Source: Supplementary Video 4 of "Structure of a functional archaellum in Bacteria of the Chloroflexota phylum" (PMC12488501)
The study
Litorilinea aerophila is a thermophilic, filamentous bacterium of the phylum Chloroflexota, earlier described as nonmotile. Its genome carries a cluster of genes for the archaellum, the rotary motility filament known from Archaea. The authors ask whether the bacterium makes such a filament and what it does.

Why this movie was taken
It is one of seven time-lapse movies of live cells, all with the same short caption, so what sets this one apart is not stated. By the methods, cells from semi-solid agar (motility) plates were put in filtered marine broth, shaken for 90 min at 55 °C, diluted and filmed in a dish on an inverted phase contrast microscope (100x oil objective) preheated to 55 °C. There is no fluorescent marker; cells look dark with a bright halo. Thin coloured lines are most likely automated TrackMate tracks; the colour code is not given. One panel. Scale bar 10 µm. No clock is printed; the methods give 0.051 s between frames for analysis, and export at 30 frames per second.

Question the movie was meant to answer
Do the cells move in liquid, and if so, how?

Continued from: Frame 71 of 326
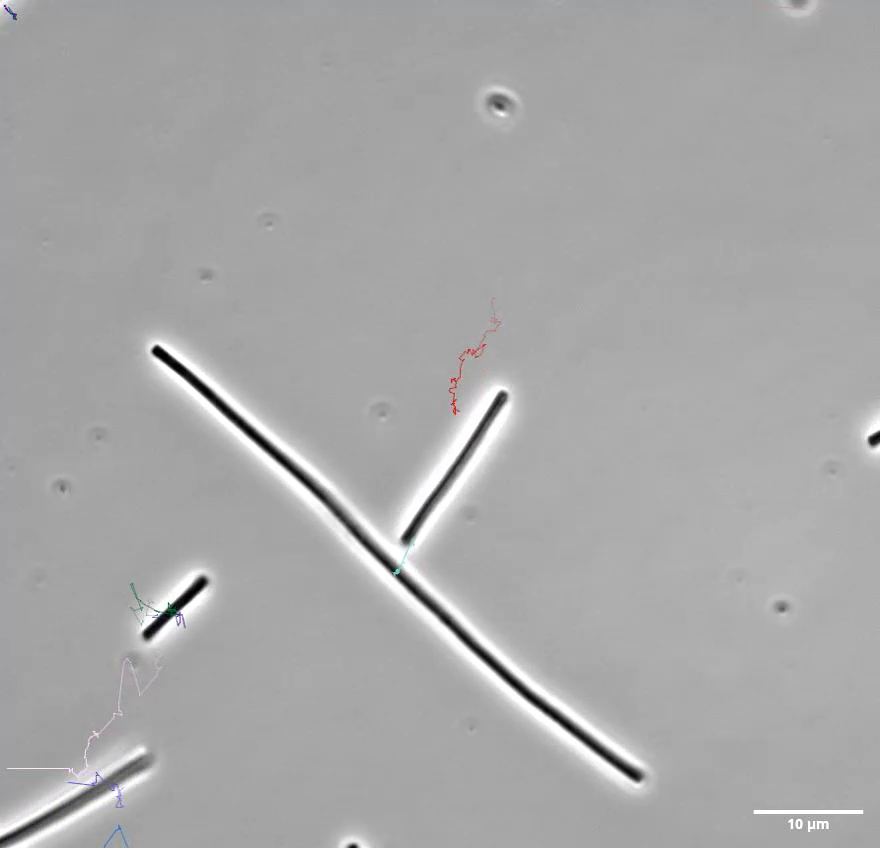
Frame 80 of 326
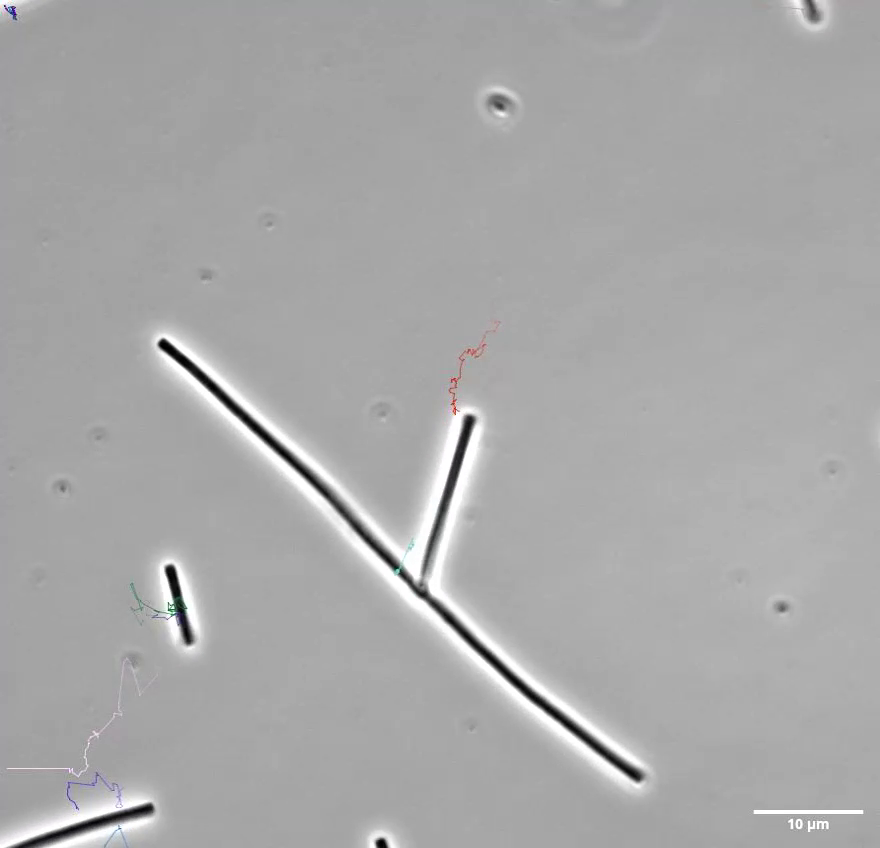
The 16 µm filament keeps swimming with the same pole leading, but now meets the 60 µm filament. It advances about 3.5 µm in 0.46 s, near 10 µm/s at first and about 6 µm/s later, almost all along its average axis, while turning some 18°. Its leading pole leaves focus, then reappears overlapping the long filament, so it may be crossing at another depth or pressing against it. One end of the long filament swings about 0.8 µm while the other stays put, so it is probably held along only part of its length.

The small piece turns in place by about 60°, most of it in the last 0.15 s, roughly ten times the expected Brownian turning. This again fits a sideways or opposed thrust.

The curved chain's tip sweeps 4–5 µm sideways as its body sharpens into a bow, again consistent with a quarter roll. Three edge chains share a direction, so local flow there remains possible, but the swimmer moves nearly across it.

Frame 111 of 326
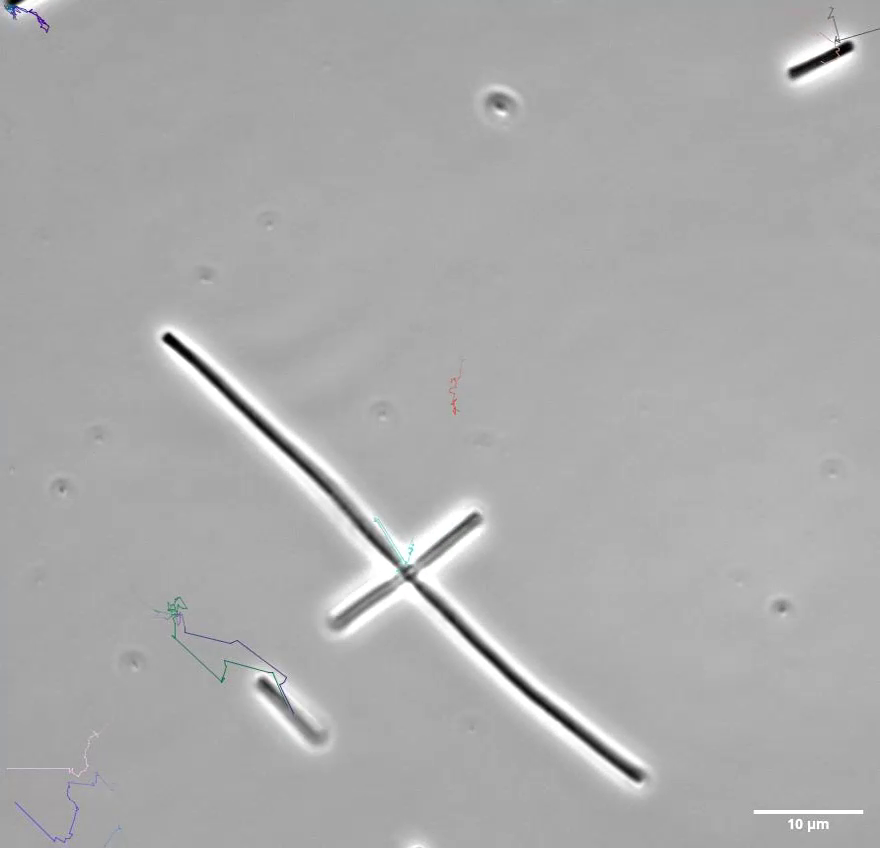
The small piece now makes the longest run so far, moving about 14 µm in 1.6 s, largely along its axis. It moves in bursts averaging roughly 14-19 µm/s over 0.25 s, separated by a brief backward shift and a near stall. The whole body leaves focus, one pole returns first, and the piece then runs again, so it swims in three dimensions. A chain this short probably does carry a working motor, and its low drag may help explain the speed.

The 16 µm filament crosses the 60 µm filament rather than being stopped by it, so it probably passes at another depth. It advances about 5 µm/s, slowing to about 3 µm/s in the last 0.5 s, and turns some 36°, perhaps held back by contact. It travels nearly at right angles to the small piece, which uniform flow cannot explain.

The 60 µm filament again moves only at one end. The curved chain leaves view, and one edge chain proves to be a separate 6 µm piece, pivoting about 40° in 0.5 s with modest travel.

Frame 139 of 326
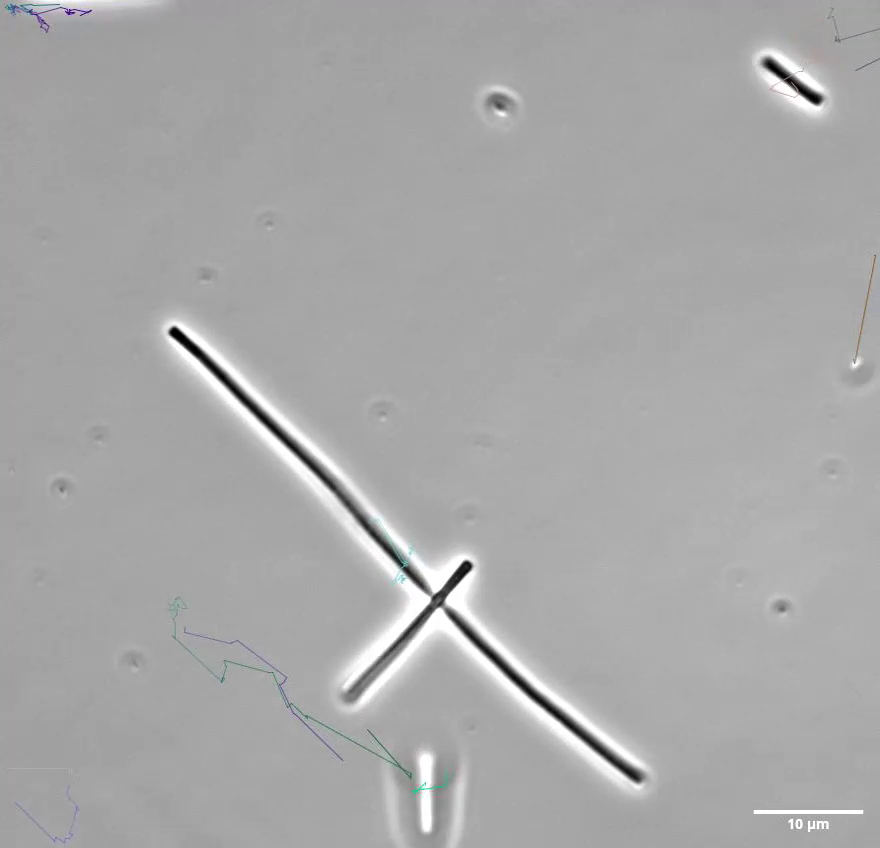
The small piece keeps running and now dives out of the focal plane. It covers about 14 µm in 1.4 s, peaking near 20 µm/s over 0.25 s, and turns about 45°. Its leading pole changes from dark to bright before the rest of the body, as expected if it goes several micrometres away in depth, pole first; afterwards it drifts partly broadside.

The 16 µm filament advances in two bursts, about 3 µm in 0.2 s and 2 µm in 0.25 s, with a pivot of over 10° between them. It then stalls, and swings 8° back. It also slips sideways, so its crossing point slides about 3.5 µm along the 60 µm filament, which argues against firm attachment. The 6 µm piece jumps nearly 4 µm in 0.3 s while rotating some 75°, then moves partly back.

During the second burst all three, plus a blurred body near the edge, shift the same general way, so flow may add to those speeds. The first burst and the later stall are not shared.

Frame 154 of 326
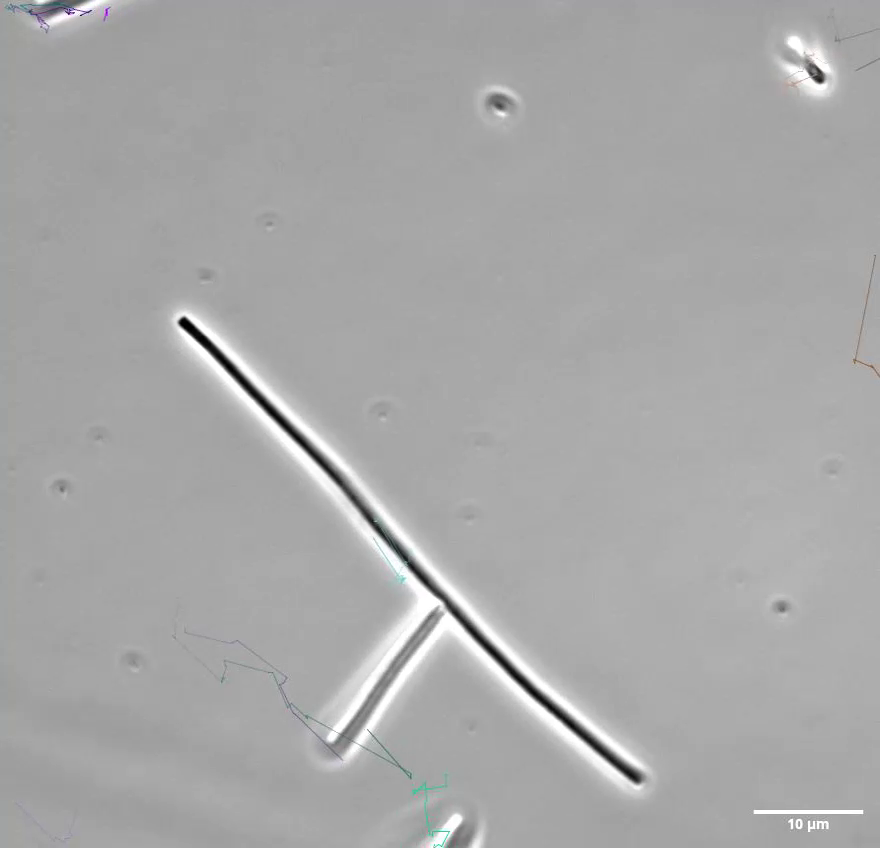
The 16 µm filament finishes crossing the 60 µm filament and swims clear, with the same pole leading throughout. It moves nearly 5 µm in 0.8 s: roughly 8–10 µm/s at first while turning some 13°, then a near stall of about 0.35 s with its rear pole still at the crossing. It pivots about 10° back within 0.1 s, then advances again, more slowly than at first, until its rear pole is free. The stall may be a motor pause or a brief snag. The long filament regains focus at the crossing, and its loose end swings about 1.3 µm sideways, so the swimmer was probably pressing on it.

The small piece, still far out of focus, now travels axially about 5 µm in 0.6 s and veers about 25° as it leaves view. It keeps moving while its neighbour stalls, so uniform flow cannot explain both. The 6 µm piece turns about 55°, mostly within 0.25 s, then swings partly back and tilts steeply, travelling only 2 µm: again turning without sustained thrust.

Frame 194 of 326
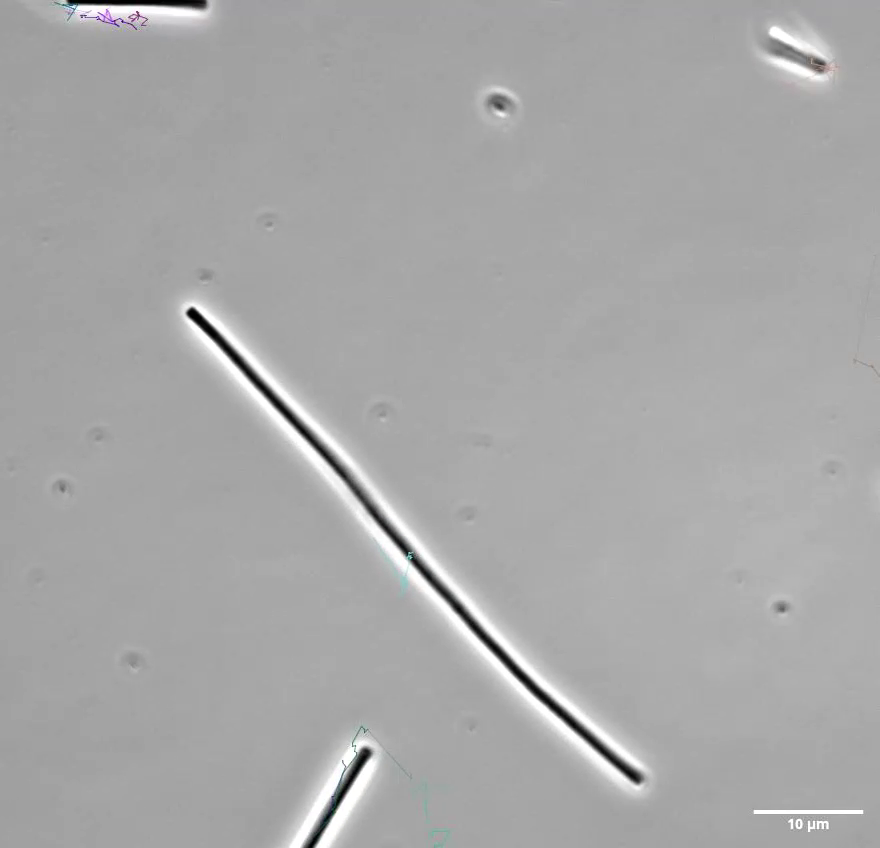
The 16 µm filament now makes its longest sustained run, swimming away from the 60 µm filament with the same pole leading. After a pause of about 0.2 s it covers about 15 µm within 2 s, close to its own axis and mostly at 6–9 µm/s, with no reversal or long halt. Net thrust can evidently last for seconds, so its earlier stalls were not a fixed rhythm. It turns about 12° as its front pole leaves focus, then swings back and levels within 0.4 s. Its bow keeps changing side every one to three frames, so the body probably rolls several times a second during this run too, as off-axis thrust from a rotary motor would make it do.

The 6 µm piece turns about 150°, nearly all in one sense, apart from a pause of about 0.7 s. One step exceeds 60° in 0.3 s, several times Brownian turning, while its centre drifts nearly at right angles to the swimmer, against uniform flow.

The 60 µm filament's loose end swings about 1 µm although the swimmer is far away, so contact need not explain its earlier swing. Thermal bending, flow or its own motor could.

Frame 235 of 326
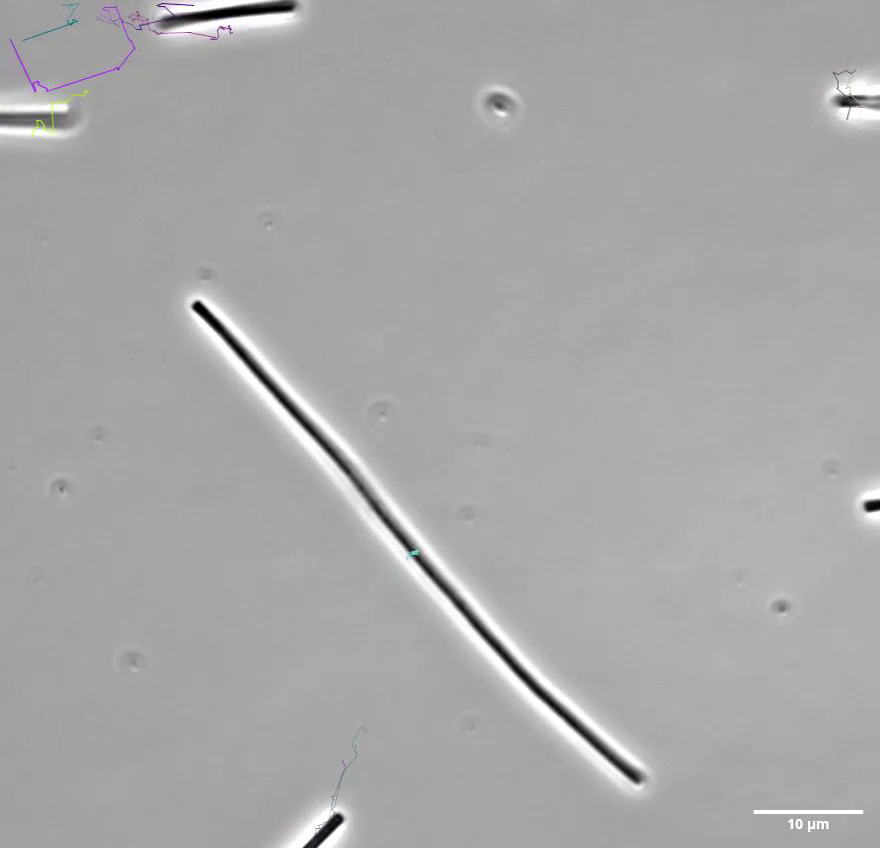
Thrust without steady travel now dominates: several chains turn through large angles, each in its own way. A chain at least 15 µm long enters pole first, then sweeps through about 140° in 1.4 s, its tip moving at over 20 µm/s, and blurs as it exits. Brownian motion should turn such a chain less than about 10° in that time, so a sideways force near one pole, probably from a rotating archaellum, is the likelier cause. Its 13 µm neighbour travels about 8 µm the other way, mostly axially, while swinging some 20° and back. Such opposite motion side by side argues strongly against shared flow.

The 6 µm piece turns about 210° in the opposite sense to the sweeping chain, tilting as it goes, then starts leaving view. The 16 µm filament runs about 3.5 µm in 0.36 s, then its sustained run ends: its rear pole slips back and sideways by nearly 2 µm and swings some 15° one way, then over 30° back, with slow net advance. With most of its body out of view, reversal and pivoting cannot be separated.

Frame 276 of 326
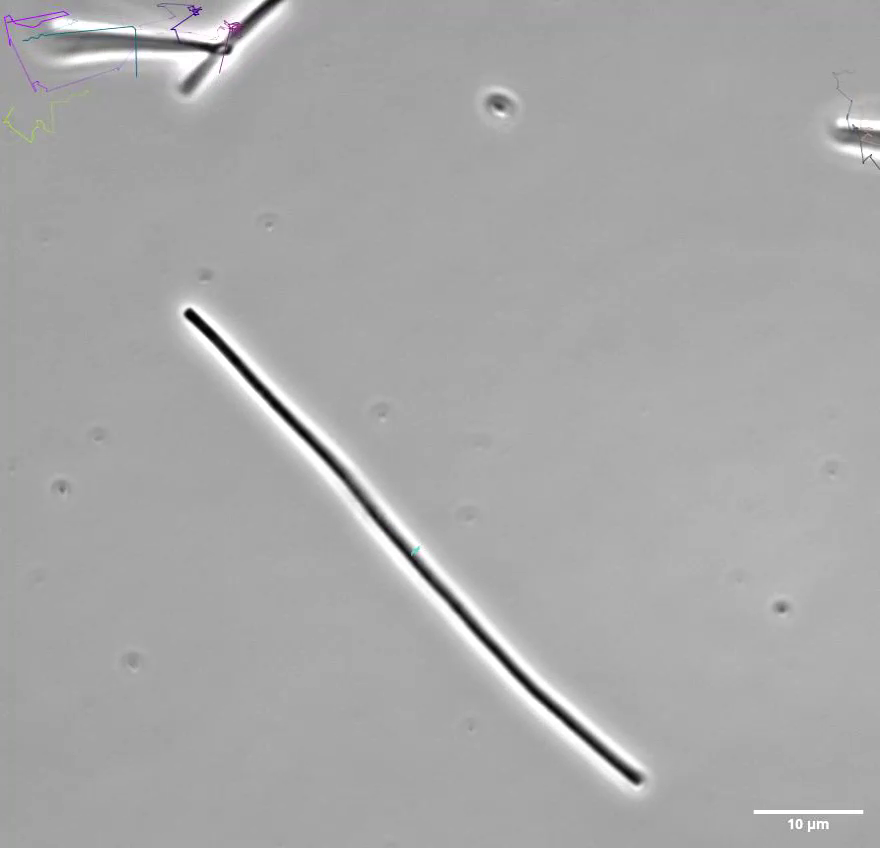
Turning again gives way to abrupt thrust. For about 1.7 s the 13 µm chain's visible pole moves only about 3 µm as the body slowly swings some 20–25°. Over the next 0.35 s the pole advances nearly 6 µm, mostly along the chain though partly sideways, while the body turns about another 15°, as expected if a motor resumes net thrust.

A blurred chain, perhaps the one that swept out earlier, meanwhile re-enters and swings through some 60°, opposite to the 13 µm chain's turn but in the same sense as that earlier sweep. One pole comes into focus across the 13 µm chain. The two may touch or cross at different depths, but the 13 µm chain advances toward the newcomer, so being pushed away cannot explain its burst.

Beyond the 60 µm filament, an edge chain shortens to a bright spot, standing nearly upright for about 0.5 s, then tilts back without much travel. The likely 16 µm filament leaves view. The 60 µm filament's loose end still sways nearly 2 µm sideways, with no swimmer visible beside it, while its other end stays fixed.

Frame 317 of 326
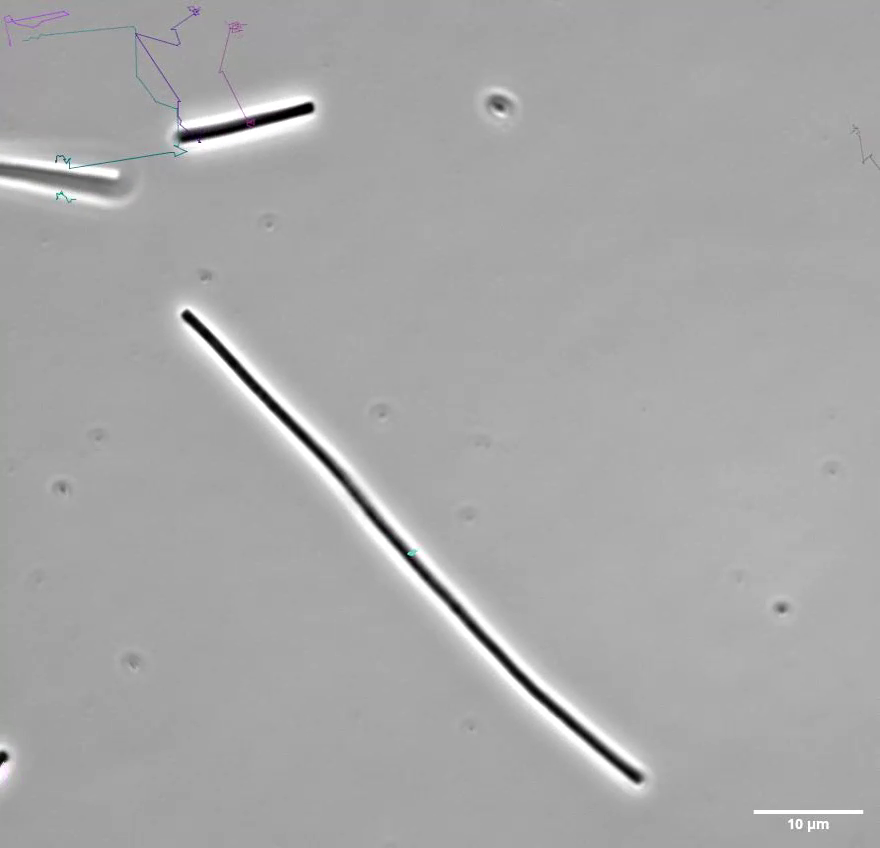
Two neighbouring chains now show thrust and turning at their clearest. The chain that had re-entered proves to be about 16–17 µm long and turns roughly half a circle in 2.1 s, always in one sense. It sweeps about 100° in 0.7 s, its focused pole moving near 40 µm/s at the fastest, then advances over 5 µm almost axially in about 0.4 s while turning only a little, then sweeps again, one end out of focus. Brownian motion would turn it only a few degrees, so a motor probably alternates between sideways and axial thrust.

The 13 µm chain first advances about 6 µm in 0.7 s, turning slightly the opposite way, then swings about 30° in 0.36 s around one nearly fixed pole. That pole may be caught on glass, or its close neighbour may be driving the turn by contact or flow, since both now turn alike. It then lies flat with little net travel but rocks by 10–15° at a time, and its bow flips, holds, and flips again, so it probably rolls unevenly; its own motor or the moving neighbour could do this. The track joining the two is probably a tracking error. The 60 µm filament still goes nowhere.

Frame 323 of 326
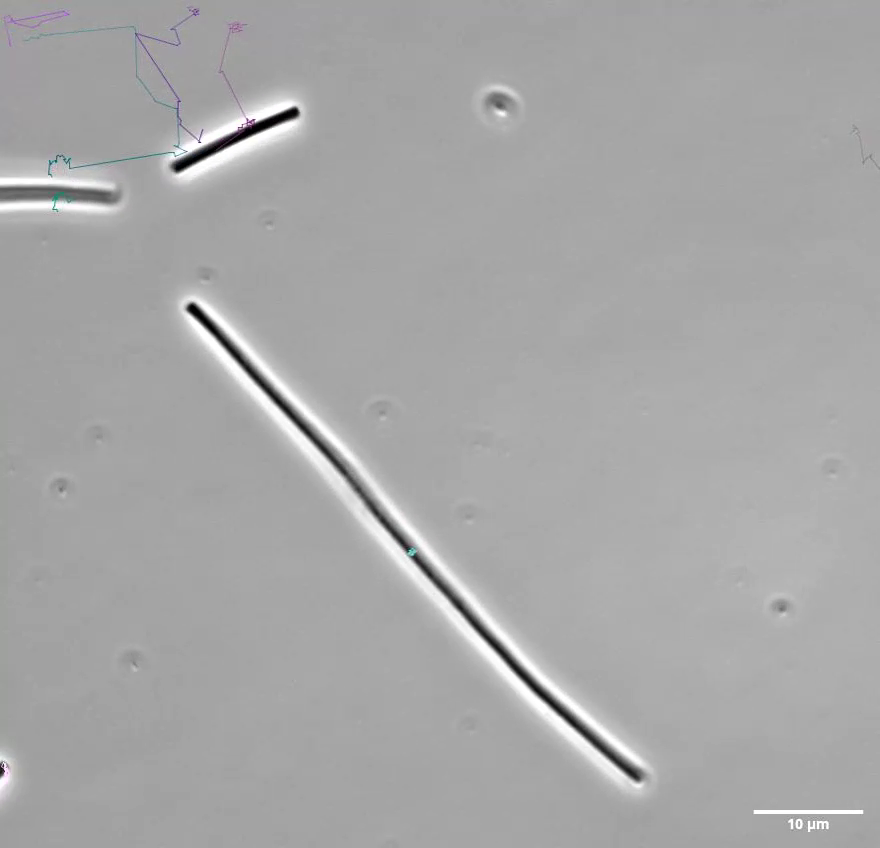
The 13 µm chain slides backward, then turns sharply, so its motor is probably still producing changeable thrust. During the first 0.15 s it shifts about 1 µm, mostly along its axis, toward the pole nearer its neighbour, which blurs as it tilts in depth. It then turns some 13° in the next 0.15 s, several times what Brownian rotation should give, as that pole returns to focus. Its gentle bow fades and seems to reverse slightly, which fits rolling, but flexing or tilting could look similar.

The neighbouring edge chain moves about 2 µm almost purely broadside while turning a few degrees in the same sense and coming closer to focus. Both take a similar sideways step together, so fluid coupling or local flow probably contributes, and this turn is weaker evidence for independent motors than earlier runs. Uniform flow fits poorly, however: the loose end of the 60 µm filament sways 0.8 µm roughly the opposite way, while its other end stays put.

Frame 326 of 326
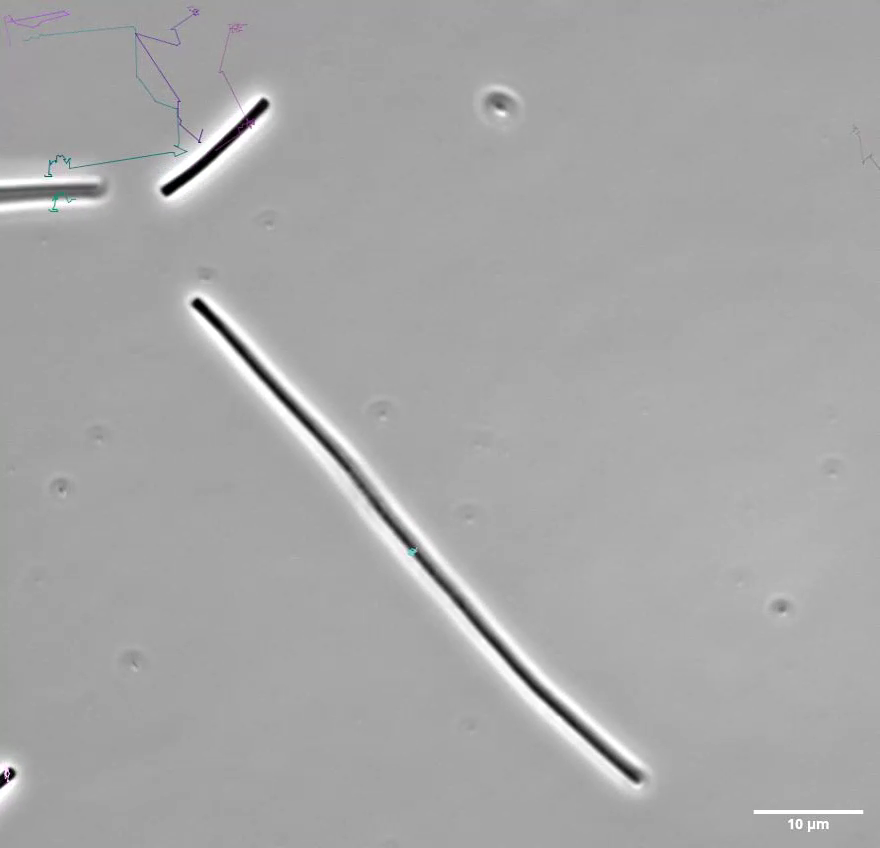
The 13 µm chain swims and turns at once, which supports a motor of its own more strongly than its last, partly shared turn did. In 0.15 s it moves about 2 µm, mostly along its axis, near 13 µm/s, with the pole nearer its neighbour leading, while turning steadily by some 17°. Both are several times the Brownian expectation. Its bow straightens and then clearly reverses while staying in focus, so it has probably rolled about half a turn, which would be roughly 3 turns per second; flexing remains possible.

The neighbour's tip retreats about 1.5 µm in the first step only, so flow may add to that step but not the later ones. The 60 µm filament's loose end and a pole entering at the edge move roughly the opposite way.

Overall, the movie shows intermittent, three-dimensional swimming with frequent turning, unlike gliding or twitching. It cannot show that archaella drive it; that needs electron microscopy and, ideally, mutants.

